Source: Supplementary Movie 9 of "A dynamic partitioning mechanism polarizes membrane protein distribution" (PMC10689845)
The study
The authors image fluorescently tagged membrane proteins in living Dictyostelium and mammalian cells, and ask how different proteins come to occupy different regions of the plasma membrane.

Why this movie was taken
It is part of a test in which chemoattractant is added to the whole bath, so that receptors are activated all around each cell. Developed Dictyostelium discoideum cells co-express CynA-KikGR, a peripheral membrane protein, and PHCrac-mCherry, a sensor that binds the lipid PIP3. Cells were pre-treated with 5 µM Latrunculin A for about 25 min to block actin polymerization and immobilize them. cAMP (10 µM final) is added at 0 s. Laser-scanning confocal, one frame every 2.5 s, from -82.5 s to 540 s on the printed clock. The same field is shown twice: left, green, taken to be CynA-KikGR; right, magenta, taken to be PHCrac-mCherry (channels inferred from the text and colours). A '+cAMP stimulation' label marks the addition. Scale bar 10 µm.

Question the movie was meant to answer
Where in the cell is each of the two proteins before and after cAMP is added, and does either distribution change over time?

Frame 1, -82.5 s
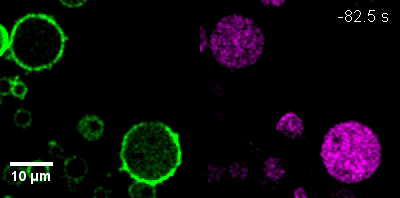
These Dictyostelium cells are primed to sense cAMP, the chemoattractant that developed cells use to find one another. From other work, cAMP binds G-protein-coupled receptors spread over the surface; signalling through G proteins and Ras activates PI3-kinase, which makes PIP3 on the inner membrane leaflet, while PTEN removes it. PHCrac drops out of the cytosol onto PIP3, so its membrane signal reports front-type activity. CynA is a peripheral protein reported to bind PI(3,4)P2 and mark resting, back-type membrane (PMC8855053). Latrunculin removes actin-driven protrusion and movement, so any redistribution after uniform cAMP should come from the signalling and lipid network rather than from crawling or an external gradient.

Before stimulation, the two large cells are round, as expected without a working actin cortex, and their membranes are mostly in the resting state. CynA lines the upper cell evenly with very little in the cytosol. The lower cell holds more cytosolic CynA, and its rim is weak at the top, less than half as strong as on the right and bottom, although PHCrac is not enriched there; that stretch is already poor in CynA. PHCrac fills the cytosol of both, so PIP3 is low at their membranes. A small neighbouring cell is different: PHCrac lines its upper edge, so it is probably already making a local PIP3 patch. The other small bodies are probably fragments or off-centre slices.

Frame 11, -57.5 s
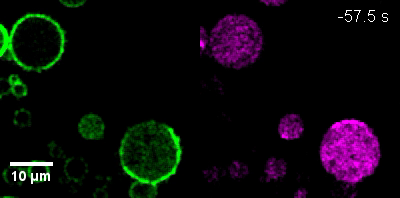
Even before cAMP, the signalling network fires on its own: at least two cells make local PIP3 patches without added chemoattractant or working actin. In the small cell, PHCrac concentrates at the upper edge, then appears on the right, lower right and finally, weaker, at the lower left, covering about half the circumference in 20 s. This fits a travelling wave, although rotation of the small cell is not excluded. In other work, PIP3 waves also travel around latrunculin-treated cells, and they need PI3-kinase and PTEN (PMC6432713).

The large lower cell starts its own crescent at the top at about -65 s, and it strengthens by -57.5 s. CynA was already weak along this arc and now halves again, to about the level of the cytosol, while it stays on the rest of the rim. This membrane has therefore switched locally to the front-type state, perhaps because it was closest to threshold. Probably Ras/PI3-kinase activity amplifies itself there while the lipid that holds CynA falls, releasing CynA locally. The upper large cell remains at rest, with a complete CynA rim and cytosolic PHCrac, so the firing is not synchronized between cells.

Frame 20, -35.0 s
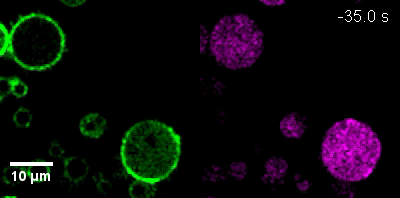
The spontaneous PIP3 patches switch off and new ones fire elsewhere, as expected of an excitable network. In the large lower cell, PHCrac leaves the top within about 5 s, so PIP3 there is quickly removed, probably by PTEN and other phosphatases as PI3-kinase activity falls. From about -42.5 s, a weaker patch appears at the lower right and persists to -35 s. No PIP3 band is seen moving between the two sites, so this looks like a separate firing.

CynA follows closely in the opposite sense. At the top it returns within about 5 to 7 s of PIP3 loss, nearly to its own starting level, which was weak from the outset. At the new lower-right patch it falls by roughly a third. After a brief local firing, then, the back state re-forms almost as fast as PIP3 clears, so CynA's binding sites are probably restored quickly there. The weak top looks like a lasting regional difference.

The small cell loses its lower-left spot, then refires along its bottom at -47.5 s; the patch shifts to the lower right and fades by -35 s. A dark area opening inside it is probably a vacuole or a change of slice. The upper large cell stays at rest.

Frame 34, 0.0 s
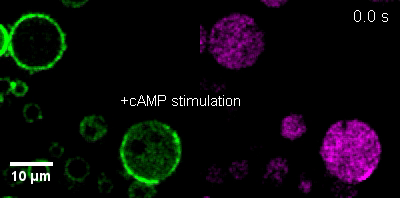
At the moment cAMP is added, the cells are still in their own pre-stimulus states, with no global response. The upper large cell has stayed fully back-type, with a complete CynA rim and cytosolic PHCrac, which makes it the cleaner baseline for what follows.

The large lower cell is less settled. Its lower-right PIP3 patch strengthens until about -20 s, fades by about -12.5 s, and then fires again at the same site from about -7.5 s, growing into a sharp arc at 0 s. Because this second firing begins before cAMP, it is spontaneous rather than a receptor response. CynA tracks it inversely, thinning while the patch is strong, recovering partly in the gap, and thinning again, so the local back state can fail and re-form within seconds. CynA along the top stays weak but steady, a lasting regional difference. Over this whole pre-stimulus period the cell has lost roughly a quarter of its rim CynA while its cytosolic pool has risen slightly, probably through repeated firing with a little bleaching. It therefore meets cAMP already partly shifted away from the back state.

The small cell now shows only diffuse PHCrac, so its firing has paused.

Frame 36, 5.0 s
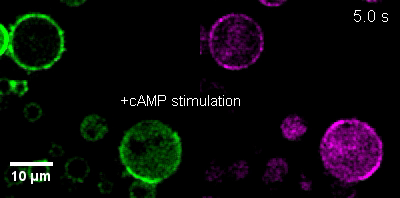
The cells are now answering the uniform cAMP: receptors all around the surface are switching on PIP3 production, and the response takes only seconds. In the upper large cell, silent until now, PHCrac starts to leave the cytosol by 2.5 s and forms a nearly complete rim by 5 s, with the interior down to about half. That fits PI3-kinase activation around the whole perimeter rather than the spread of one patch. A third cell, cut by the field edge above it, forms a PHCrac rim on the same schedule.

CynA still lines the upper cell at 2.5 s unchanged; by 5 s its rim is at most slightly weaker, but the interior has just begun to brighten. PIP3 therefore rises first and CynA release starts a few seconds behind, probably as the lipid that holds it begins to fall.

The lower cell responds unevenly. Its existing lower-right arc strengthens first, then PHCrac appears along the upper left, top and right side. CynA fades from much of the rim and its cytosolic signal rises, but it persists along the lower left and bottom, where PHCrac is weakest. This back-type region may be harder to switch. The small cell shows no clear recruitment yet, perhaps because it is refractory after its earlier firing.

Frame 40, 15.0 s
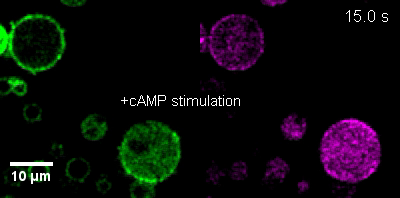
The cells reach the peak of their PIP3 response and then begin to shut it down, although nothing has removed the cAMP. In the lower large cell, PHCrac covers most of the rim by 7.5 to 10 s, including the bottom, so that region was slower to switch rather than resistant. The rim then weakens, and by 15 s PHCrac is largely back in the cytosol, with a faint edge left along the top. The upper cell's rim fades on a similar schedule but lingers. This looks like adaptation: in other work, RasGAP activation delayed behind the RasGEFs lowers Ras and PI3-kinase activity and PTEN clears PIP3, while the receptor itself may also desensitize (PMC10865387).

CynA moves the other way in both cells. In the lower cell it thins further at the lower left and bottom and is largely cytosolic by 15 s. In the upper cell the rim stays complete but has lost nearly a fifth of its strength by 15 s, while the dim interior has brightened by almost half, so this cell is releasing CynA too, only more slowly. The bright neighbour pressed against it shows the same thing: its interior fills with CynA within 7.5 s. Release is thus shared, and its speed differs between cells. The small cell still shows no clear recruitment.

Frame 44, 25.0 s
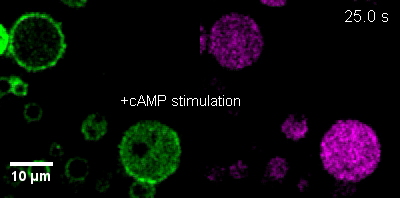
The cells complete the shut-off of their first PIP3 response, although nothing has been done to remove the cAMP. In the upper large cell, the weak PHCrac rim breaks up after about 17.5 s and is gone by 25 s; in the lower cell, the last edges at the top and lower right disappear by about 20 s. PHCrac now fills both interiors evenly, so PIP3 is back near its resting level, strengthening the case for adaptation: inhibition has caught up with receptor signalling all around the membrane.

CynA does not come back with it. In the lower cell the rim stays thin and patchy and the cytosolic level is unchanged from 15 s. In the upper cell release goes on as PIP3 clears: by 25 s cytosolic CynA has about doubled from its resting level and the rim is down by a fifth, though still complete. The change is therefore not a mirror image of PIP3; probably CynA's binding lipid, or its affinity for the membrane, stays low after PIP3 has been removed.

The small cell behaves locally rather than globally: PHCrac gathers on its lower right at about 20 to 22.5 s, the first firing there since cAMP arrived.

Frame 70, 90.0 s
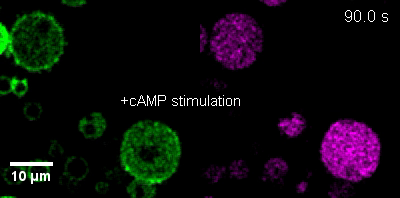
The upper large cell goes on losing CynA from its membrane, long after its PIP3 pulse ended. Its first, quick release levels off between about 25 and 42 s; a second, slower release then follows, and the rim becomes beaded while the interior keeps brightening. By 90 s cytosolic CynA is about three times its resting level and only a thin rim remains. The cell keeps its size and its interior gains what the rim loses, so bleaching or a change of slice is less likely than release. PHCrac stays cytosolic, so ongoing high PIP3 is not required; probably CynA's binding lipid, or its affinity for the membrane, keeps falling slowly under cAMP.

The lower large cell shows no net return of CynA: its patchy rim and high cytosolic level stay flat from about 15 s to 90 s. It released in seconds what the upper cell releases over more than a minute, yet both now sit in a similar state, with PIP3 low and the back marker off much of the membrane.

The small cell's local PIP3 patch shifts from its lower right to the upper right by 35–47.5 s and is gone by 57.5 s, so adaptation has not abolished local excitability there.

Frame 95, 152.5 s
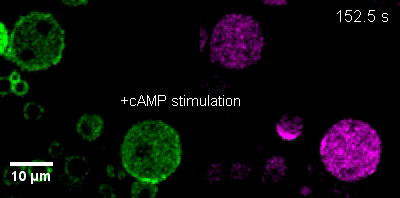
The adapted cells begin firing local PIP3 patches again, although the cAMP has not been washed out. Apart from a faint build-up on the left of the lower large cell, PHCrac stays cytosolic up to about 132.5 s. By 142.5 s the small cell gathers PHCrac at its lower left, which grows by 152.5 s into a strong crescent along its bottom as its interior dims. The lower large cell shows a weaker arc on its left and upper left from about 137.5 s, still present on the left at 152.5 s, with a faint lower-right edge. In other work, a uniform cAMP pulse is likewise followed by a second phase of scattered patches: adaptation damps the global response, but local Ras/PI3-kinase feedback can still cross threshold.

CynA has not yet begun to return in either large cell. In the lower cell most is cytosolic and the rim is, if anything, slightly fainter, so its membrane is probably still poor in binding sites. The bright stretch at its base adjoins another body and may include that body's membrane. In the upper cell, release has run its course: cytosolic CynA has been level since about 110 s at more than three times its resting value, over a thin, uneven rim. This cell fires no PIP3 patch, so CynA loss alone does not trigger firing.

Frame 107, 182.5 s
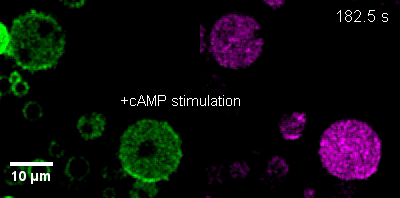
The small cell's PIP3 activity now travels along its membrane and then splits. PHCrac holds a bottom crescent until 157.5 s, shifts to the lower right and right side by 162.5–167.5 s, weakens at 172.5 s, then brightens at the upper right while a separate patch sits at the bottom through 182.5 s. That suggests an excitable wave: active membrane probably recruits its neighbours while inhibition and phosphatases quench the membrane behind. Slight cell rotation could contribute, but one patch becoming two is hard to explain by rotation alone.

In the lower large cell, the left arc fades unevenly and is weak by the end, while the lower right edge fires strongly at 177.5–180 s, then weakens. This site also fired before cAMP, so it may be locally more excitable, and CynA thins there as it fires. Elsewhere CynA has begun to return: the cytosolic level falls by about a tenth from about 165 s and a thin rim strengthens along the lower left and bottom. Back-state recovery thus starts about two and a half minutes after PIP3 cleared, away from the active edge.

The upper cell is unchanged: PHCrac cytosolic, CynA rim thin and patchy.

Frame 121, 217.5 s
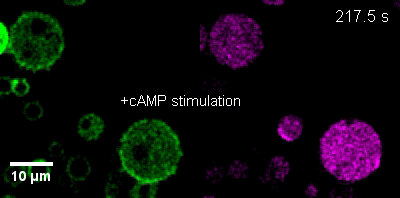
The cells stay in the excitable second phase: PIP3 patches keep firing and dying within seconds, with no renewed global response. In the small cell, both patches are gone by 187.5 s, so the split wave collapsed rather than travelling on. The bottom fires strongly again at 195 s, weakens by 200 s, and a lower-left crescent forms by 217.5 s. Repeated firing from the bottom suggests that this membrane has a lower threshold, probably re-excited each time local inhibition decays.

In the lower large cell, PHCrac marks a short upper-left arc at 195 s, gone by 200 s, then the right edge at 212.5 s and lower right at 217.5 s. These weak patches probably die before feedback can spread them.

CynA's rim in this cell is somewhat more continuous by 217.5 s, clearest on the lower left, though much remains cytosolic, so back-state recovery is slow but continuing. In the upper cell, whose CynA had been level since about 110 s, the cytosolic signal has slipped by about a tenth, while the rim is barely stronger; recovery there is only starting. Its PHCrac stays cytosolic.

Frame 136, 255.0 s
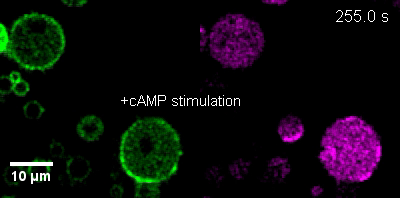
Both large cells are now re-forming the back state: CynA is moving out of the cytosol and back onto the membrane. In the upper cell the thin, broken rim becomes continuous from about 237.5 s and is clearly stronger by 255 s, but with only roughly a quarter of the loss made good; the interior is still about three times as bright as at rest. This reversal argues that the earlier loss was release rather than bleaching. CynA's binding lipid is probably being restored, through slow adaptation or perhaps because the cells are degrading cAMP.

The lower cell recovers unevenly: its CynA rim strengthens along the left and bottom but stays thin at the top. PHCrac marks its right edge at 222.5 s, fades, then returns at the right, lower right and top by 255 s, so firing continues as recovery proceeds, on the side where CynA is weakest. A broader left-side PHCrac signal extends inward and overlaps strong CynA, so it may not be a membrane patch.

In the small cell, PIP3 strengthens along the left and lower left by 242.5 s, then shifts through the bottom to the lower right, again like a travelling wave.

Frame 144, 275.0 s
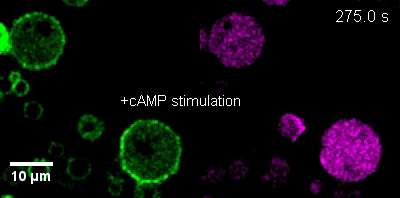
The small cell carries one PIP3 wave along its membrane, while the large lower cell falls mostly quiet and moves further toward the back state. In the small cell, the PHCrac crescent moves from the bottom through the lower right by about 265 s, and along the right side toward the top by 275 s, leaving the bottom dim. It covers roughly a quarter of the circumference in 20 s without working actin. Active membrane probably ignites its neighbour ahead while inhibition and phosphatases clear PIP3 behind, though some rotation remains possible. The cell's outline turns angular at the last moment, which may be movement or a change of slice.

In the lower cell, the right, lower-right and top PHCrac patches disappear by about 262.5 s, without spreading; a small new focus begins on its lower left at 275 s. CynA now forms a more continuous rim, including the formerly thin top and right side, and its cytosolic signal falls to about its level when cAMP was added. This fits renewed binding sites once firing stops. The upper cell keeps its partly recovered CynA rim and cytosolic PHCrac.

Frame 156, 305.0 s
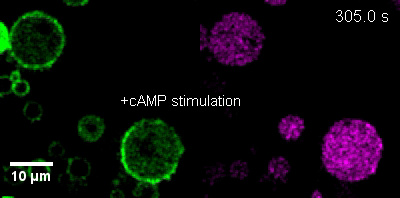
The small cell's PIP3 wave dies, and the large lower cell fires in several short bursts. In the small cell, PHCrac shrinks to a weak right and upper edge by 280 s and is fully cytosolic from about 285 s on. The wave therefore ended rather than completing a circuit, probably because it met membrane still refractory or because inhibition outpaced its feedback.

In the lower cell, a small PHCrac focus on the lower left brightens at 277.5 s and is gone by 282.5 s. After a quiet spell, a sharp crescent appears at the lower right at 297.5 s and fades within about 5 s; a broken arc then runs up the right side by 305 s. Each burst probably crosses threshold locally and is shut off before it spreads. CynA thins along the right and upper right over the same interval, by up to half at the upper right, but remains strong on the left and bottom. The cell is thus weakly polarized under uniform cAMP, with the previously active side switching first. CynA's return had not made that membrane immune to firing.

The upper cell, with PHCrac cytosolic, keeps moving toward the back state: its rim is stronger, and its cytosolic CynA has come down about halfway to the resting level.

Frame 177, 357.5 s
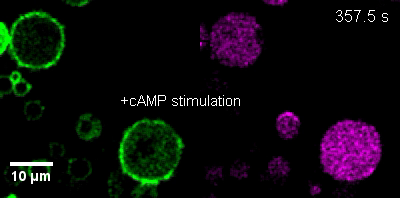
The large lower cell turns its weak right-sided firing into a short PIP3 wave, then shuts it off. PHCrac condenses into a sharp lower-right crescent by 312.5 s, lies along the right side at 322.5 s, leaves only a faint upper-right edge at 332.5 s and is cytosolic by 340 s. The right-sided polarity was therefore transient, and this patch, unlike several earlier ones there, did spread. Feedback probably ignited the membrane ahead while inhibition cleared PIP3 behind, until the front failed.

CynA is thin along this right side while the wave passes. At the lower right it rebuilds within about 15 s of the crescent leaving, although part of that brightness is a small bulge on the surface. The right and upper right stay thin to 357.5 s, while the left and bottom are strong. Recovery after a local firing can thus be far quicker than after the global response, but it is not uniform, perhaps because some stretches of membrane hold fewer binding sites.

The small cell, quiet for about a minute, refires at its top by 347.5 s; the crescent widens by 357.5 s as its interior dims, so its refractoriness was temporary. In the upper cell the CynA rim strengthens further over a dimming interior, with PHCrac cytosolic.

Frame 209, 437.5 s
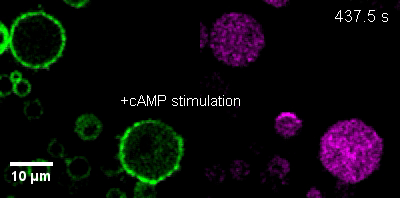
The small cell keeps firing from its top, while both large cells settle into the back state. Its PHCrac crescent spreads along the top and upper left by 370 s and is gone by 385 s. A small focus appears at the top at 397.5 s and weakens by 410 s. Another appears at the top and upper left by 425 s, and by 437.5 s a strong crescent caps the cell. The small foci probably fell below the level needed to ignite neighbouring membrane until inhibition had decayed. Repeated firing here weakens my idea that the bottom had a fixed lower threshold, unless the cell has rotated. CynA in this cell is mostly cytosolic with little rim, consistent with a membrane biased toward the front state.

In the lower large cell, PHCrac makes only faint, brief marks on the right side, while CynA forms a stronger rim by 437.5 s, including the right side, and its cytosolic level drops by about a quarter. The upper cell now completes its recovery: its interior darkens until, by about 437.5 s, cytosolic CynA is back at its resting level under a strong rim, with PHCrac cytosolic throughout. Its back state has taken some seven minutes from cAMP addition to be lost and rebuilt, against about 25 s for its PIP3 pulse.

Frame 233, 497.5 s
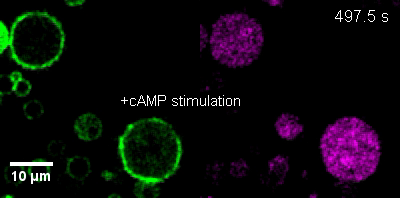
The small cell's latest PIP3 patch lingers, then collapses without becoming a far-travelling wave. Its PHCrac crescent shifts from the top to the upper left by 457.5 s, weakens on the left at 467.5 s, brightens again at the upper left by 477.5 s, and is almost gone by 487.5 s. Local feedback probably re-ignited that membrane once, while inhibition or phosphatases stopped it from spreading further. By 497.5 s PHCrac is cytosolic, yet CynA is still mostly cytosolic with little rim, so low PIP3 alone does not quickly bring CynA back here. Its binding lipid may stay low after repeated firing, although this small cell may simply bind CynA poorly.

The large lower cell shows no sustained PIP3 patch, and CynA keeps a continuous though uneven rim with some still cytosolic. The upper cell is unchanged: strong CynA rim, cytosolic PHCrac. Both large cells therefore hold the back state more than eight minutes after cAMP was added.

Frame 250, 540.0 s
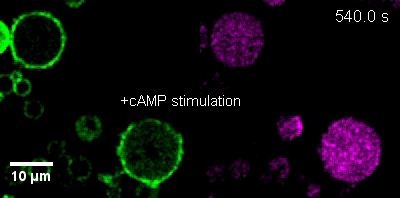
The small cell fires once more as the recording ends, so the network stays excitable nine minutes after cAMP was added. Its PHCrac remains cytosolic until about 525 s, is perhaps slightly stronger on the right by 532.5 s, and forms a sharp crescent there at 540 s as the rest of the interior dims. About 50 s of silence since its last patch probably let inhibition decay. Its firing site has now moved to the right side, which further weakens the idea of one fixed low-threshold region.

The lower large cell fires one short patch that creeps from the lower right at about 502.5–505 s to the bottom by 507.5–510 s, then a separate brief mark at the bottom at 517.5 s. Neither goes further, so feedback still ignites but is quickly quenched. Its CynA rim is strong on the left, right and bottom and weak and beaded along the top, the same stretch that was weak before cAMP, while cytosolic CynA is now lower than at any earlier time. The back state is therefore fully restored in this cell, with its original regional weakness. The upper cell likewise keeps a strong CynA rim and cytosolic PHCrac: its early PIP3 pulse and slow CynA release have both reversed.

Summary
In other work, Dictyostelium membrane switches between a front state, rich in PIP3, and a back state that holds CynA; Ras/PI3-kinase feedback drives firing, while delayed inhibition and phosphatases end it. Here that network ran without actin-driven movement. Before cAMP, CynA lined both large cells, weakly at the top of the lower one, and PHCrac was mostly cytosolic, although the lower and small cells fired local PIP3 patches that CynA avoided in the lower cell. Within 5 to 10 s of uniform cAMP, PHCrac moved to most of the rim in both large cells; by 25 s it was cytosolic again, which fits adaptation. CynA began to leave both within about 5 s, just behind PIP3. The lower cell had released it by 15 s; the upper cell released some by 25 s and the rest slowly until about 110 s. CynA then stayed largely cytosolic, and returned from about 165 s in the lower cell and 200 to 235 s in the upper, which was fully recovered only by about 440 s. From about 137 s, PIP3 patches and short waves recurred in the small and lower cells. At 540 s both large cells had CynA rims, the lower one uneven as at the start, and the small cell was still firing.

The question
The movie answers this clearly for the two large cells, and only partly for cause. Before cAMP, CynA is on the membrane and PHCrac mainly in the cytosol (-82.5 s), apart from spontaneous patches (-57.5 s). After cAMP, both distributions change reversibly and in opposite directions. PHCrac goes to the membrane (5 s) and returns to the cytosol by 25 s. CynA goes from membrane to cytosol (starting at 5 s in both; largely done by 15 s in the lower cell and about 110 s in the upper) and returns over minutes (255 to 437.5 s), remaining at 540 s. Local patches exclude CynA (-57.5 s, 305 s). The release is probably specific to CynA: in a companion recording with the same stimulus (Supplementary Movie 10), another tagged membrane protein keeps its rim, with no rise inside the cell, while PHCrac is recruited and lost. Falling off and returning after uniform cAMP is also reported for other trailing-edge proteins, even in latrunculin (PMC8855053). The sample is small, the small cell showed no clear global response, and there is no vehicle control or direct lipid measurement.

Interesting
CynA stays off the membrane for minutes after the global PIP3 pulse, yet before cAMP it returned to a locally fired arc within about 5 to 7 s of PIP3 loss. Its binding lipid, reportedly PI(3,4)P2, may be depleted more deeply by the global response, or continued receptor signalling may keep it low. I am confident of the difference, not the cause. Imaging an independent PI(3,4)P2 sensor alongside CynA, and washing out cAMP early, would test it.

The upper cell never visibly fired spontaneously and took about a minute to reach half its CynA release, in a quick and then a slow phase; the lower cell, already firing, took about 6 s. Excitability may set how readily the back state collapses, though different expression levels could explain it. My confidence is low, with one fully visible cell of each kind. Scoring many cells for prior firing, expression and release rate would test it.

The small cell kept firing, with waves and changing sites, while its CynA was mostly cytosolic. Weak back-state membrane may lower the firing threshold, or frequent firing may deplete CynA's sites. The firing is clear; the link is a guess. Recruiting PTEN or a RasGAP to the membrane, and tracking rotation with surface beads, would help separate these.

